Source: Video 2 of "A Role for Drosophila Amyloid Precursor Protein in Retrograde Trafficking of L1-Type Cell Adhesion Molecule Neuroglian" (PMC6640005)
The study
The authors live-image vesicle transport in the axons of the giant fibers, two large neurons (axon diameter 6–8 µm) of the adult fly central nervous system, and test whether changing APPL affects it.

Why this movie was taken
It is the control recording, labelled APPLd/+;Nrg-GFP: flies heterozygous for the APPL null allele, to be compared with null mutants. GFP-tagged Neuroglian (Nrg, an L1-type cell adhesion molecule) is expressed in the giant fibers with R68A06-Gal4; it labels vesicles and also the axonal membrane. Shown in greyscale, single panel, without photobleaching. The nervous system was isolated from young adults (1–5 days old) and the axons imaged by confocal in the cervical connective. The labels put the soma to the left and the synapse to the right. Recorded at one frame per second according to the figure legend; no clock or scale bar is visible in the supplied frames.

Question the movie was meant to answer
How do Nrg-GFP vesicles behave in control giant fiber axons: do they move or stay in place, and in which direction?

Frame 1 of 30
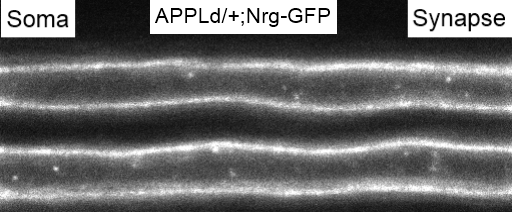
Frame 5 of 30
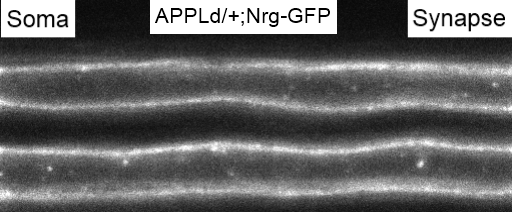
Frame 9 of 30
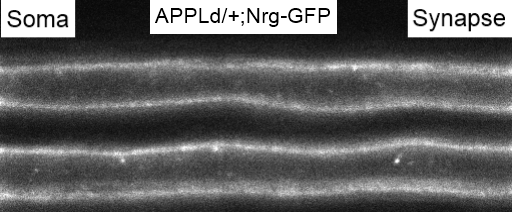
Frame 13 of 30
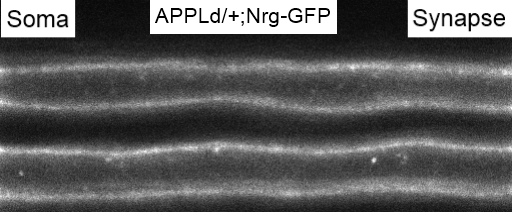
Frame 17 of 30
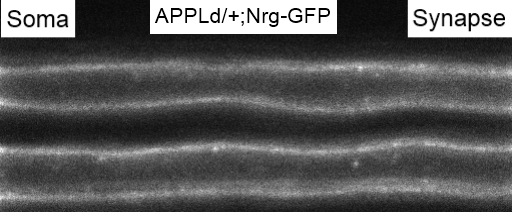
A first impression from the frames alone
The carrier may drag a membrane tubule from a nearly fixed point, slow under the load, and speed up once it separates. Seen: the carrier covers about 1.4 µm/s up to frame 7 (by the 6–8 µm diameter scale), drops to about 0.6–0.8 µm/s in frames 7–11, then takes a step of about 1.5 µm in frames 11–12. The tail is present in frames 8–10. Its tip moves only about 0.5 µm somaward in frames 8–11 while the body moves about 2 µm, so the tail lengthens and tilts toward the trailing side. In frame 11 a separate faint punctum lies where the tip was, and the faster step follows. Inference: the tail is a tubule anchored to something in the axoplasm, and its scission removes a mechanical load. The earlier notes treated tail and slowing separately; their matched timing and the nearly still tip are the new points. A second slow phase, around frames 18–20, also coincides with an oblique elongation, but the stall in frames 13–14 occurs while the body looks compact, so a load of this kind cannot explain every pause. A slower second carrier that overlapped and was left behind remains a simple alternative.

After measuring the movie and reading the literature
Vesicle's "tail" is a neighbour it overtakes
In a fly giant axon, a bright vesicle that seemed to pull out and snap a membrane tail is better explained as passing a separate, slowly drifting spot that was already there six frames earlier; whether that neighbour also slowed it cannot be told from this one event.

Two tests come first. Whether encounters slow carriers in general could not be measured: both automatic analyses missed the one known encounter. And a check of my own reading came out partly against it: the neighbour's faster drift is not explained by light spilling from the carrier. Everything below rests on one event.

The movie shows Neuroglian-GFP vesicles in fly giant fiber axons. The first reader proposed that a bright retrograde carrier drags a membrane tubule from a fixed point, slows under the load, and speeds up when it breaks.

The motion was read correctly. Steps are 8.3 pixels up to frame 7, about 3 to 4 in frames 7-11, then 8.4. An oblique appendage is visible in frames 8-10 and a separate spot in frame 11.

Its origin was not. The 'tip' is there in all six frames before the bodies blend, drifting slowly from x 406 to 402 just under the membrane while the carrier is still 31 to 13 pixels away, well above its surroundings. A kymograph shows a continuous line. Brightness dips between the two in frame 7 (modestly) and again in frames 10-11; they blend only in frames 8-9. An image built from two separate spots reproduces the tail. I infer that the carrier overtook a neighbour. Faint extra light at the midpoint leaves brief contact possible.

The slowing is undecided. Any run of four this slow appears in 66% of shuffles, slow steps recur without contact, and elongation has no relation to speed. Yet this is the slowest of the carrier's 22 four-step windows; four of five steps near the spot are slow against six of twenty elsewhere (p=0.12). The spot also drifts faster in frames 7-11, though it only regains its earlier line. Chance, contact and local crowding all remain open; no mechanical load was tested.

The paper says slow retrograde Neuroglian vesicles often change velocity and counts stationary ones; its Figures 1, 2, 3 and 5 show uneven and crossing tracks but not this event. The group's earlier paper reports the same behaviour. A review describes stationary cargo impeding passing cargo; the primary study it lists could not be opened.

Verdict: real pixels, wrong mechanism. The tail is most likely an overlap between a passing carrier and a slow punctum that was already there; whether that neighbour slowed the carrier needs faster imaging and many encounters.

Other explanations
1) Tubule pulled from an anchored point, then scission (first reader): about 3%. For: oblique lengthening link, matched timing, small midpoint excess. Against: the tip is present six frames before the blend; a dip (modest) before the tail; no elongation-speed relation.
2) Transient contact or short tether between two separate organelles, slowing the carrier and hastening the spot: about 20%. For: slowest window of 22; spot's steeper drift not explained by bleed-through; midpoint excess. Against: one event; near/far difference not significant (p=0.12 and 0.37); spot does not overshoot its earlier line; apparent rebound in frames 13-14 is confounded by a second carrier.
3) Local crowding or track switch at x 390-405, without a link: about 20%. For: a faint body also decelerates there (415, 410, 406, 403 in frames 8-11). Against: one further body only; its track is poor after frame 11; slow steps occur elsewhere.
4) A slower second carrier left behind (first reader's own alternative): in essence the best explanation, but the second body was ahead from the start and was overtaken.
5) Drift, repeated frames or display artefact: rejected.
Rivals 2 and 3 share the pre-existing punctum with the best explanation; they differ only on the slowing.

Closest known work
PMC5570280 (Kudumala 2017; passages opened), the nearest: same axons and cargo; bright slow retrograde Nrg vesicles that often change velocity, plus stationary ones. Differs: no analysis of encounters in the passages read. Left as new: at most one passing event, with no shown cause for the slowing.
PMC6823667 (crowding review; passages opened): stationary cargo can impede passing cargo; its reference list includes Che et al. 2016, 'Cargos slow down when crossing stationary organelles'. Same kind of event if the slowing is real; other neurons. Che 2016 (PMC4695265) could not be opened; title only.
PMC4674899 (passages opened): laser-induced elastic tethering of nanoparticle-loaded endosomes, gradual stalls and fast backward jumps. Same: slowing under a tether. Differs: induced tether; no backward jump seen here.
PMC5412567 (opening of abstract only, not opened): ER-contact-driven endosomal tubule fission; relevant only to the rejected reading.

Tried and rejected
Two automatic near/far encounter analyses: both missed the known encounter, so discarded; the second leaned toward slowing, and its main-movie 'near' value was negative (-0.15), suggesting tracks jumping to other spots. Bleed-through as the cause of the spot's faster drift: simulated and rejected. Synthetic-spot bridge test: faint excess, not decisive because the template is not the carrier's exact shape. Opposite and perpendicular profiles: excess on the punctum side, as two overlapping spots would also give. Elongation against speed: none. Recoil of the spot: discarded, second carrier in the same place. My first statement that equally long slow spells occur without contact was wrong: the others last two steps, this one four.

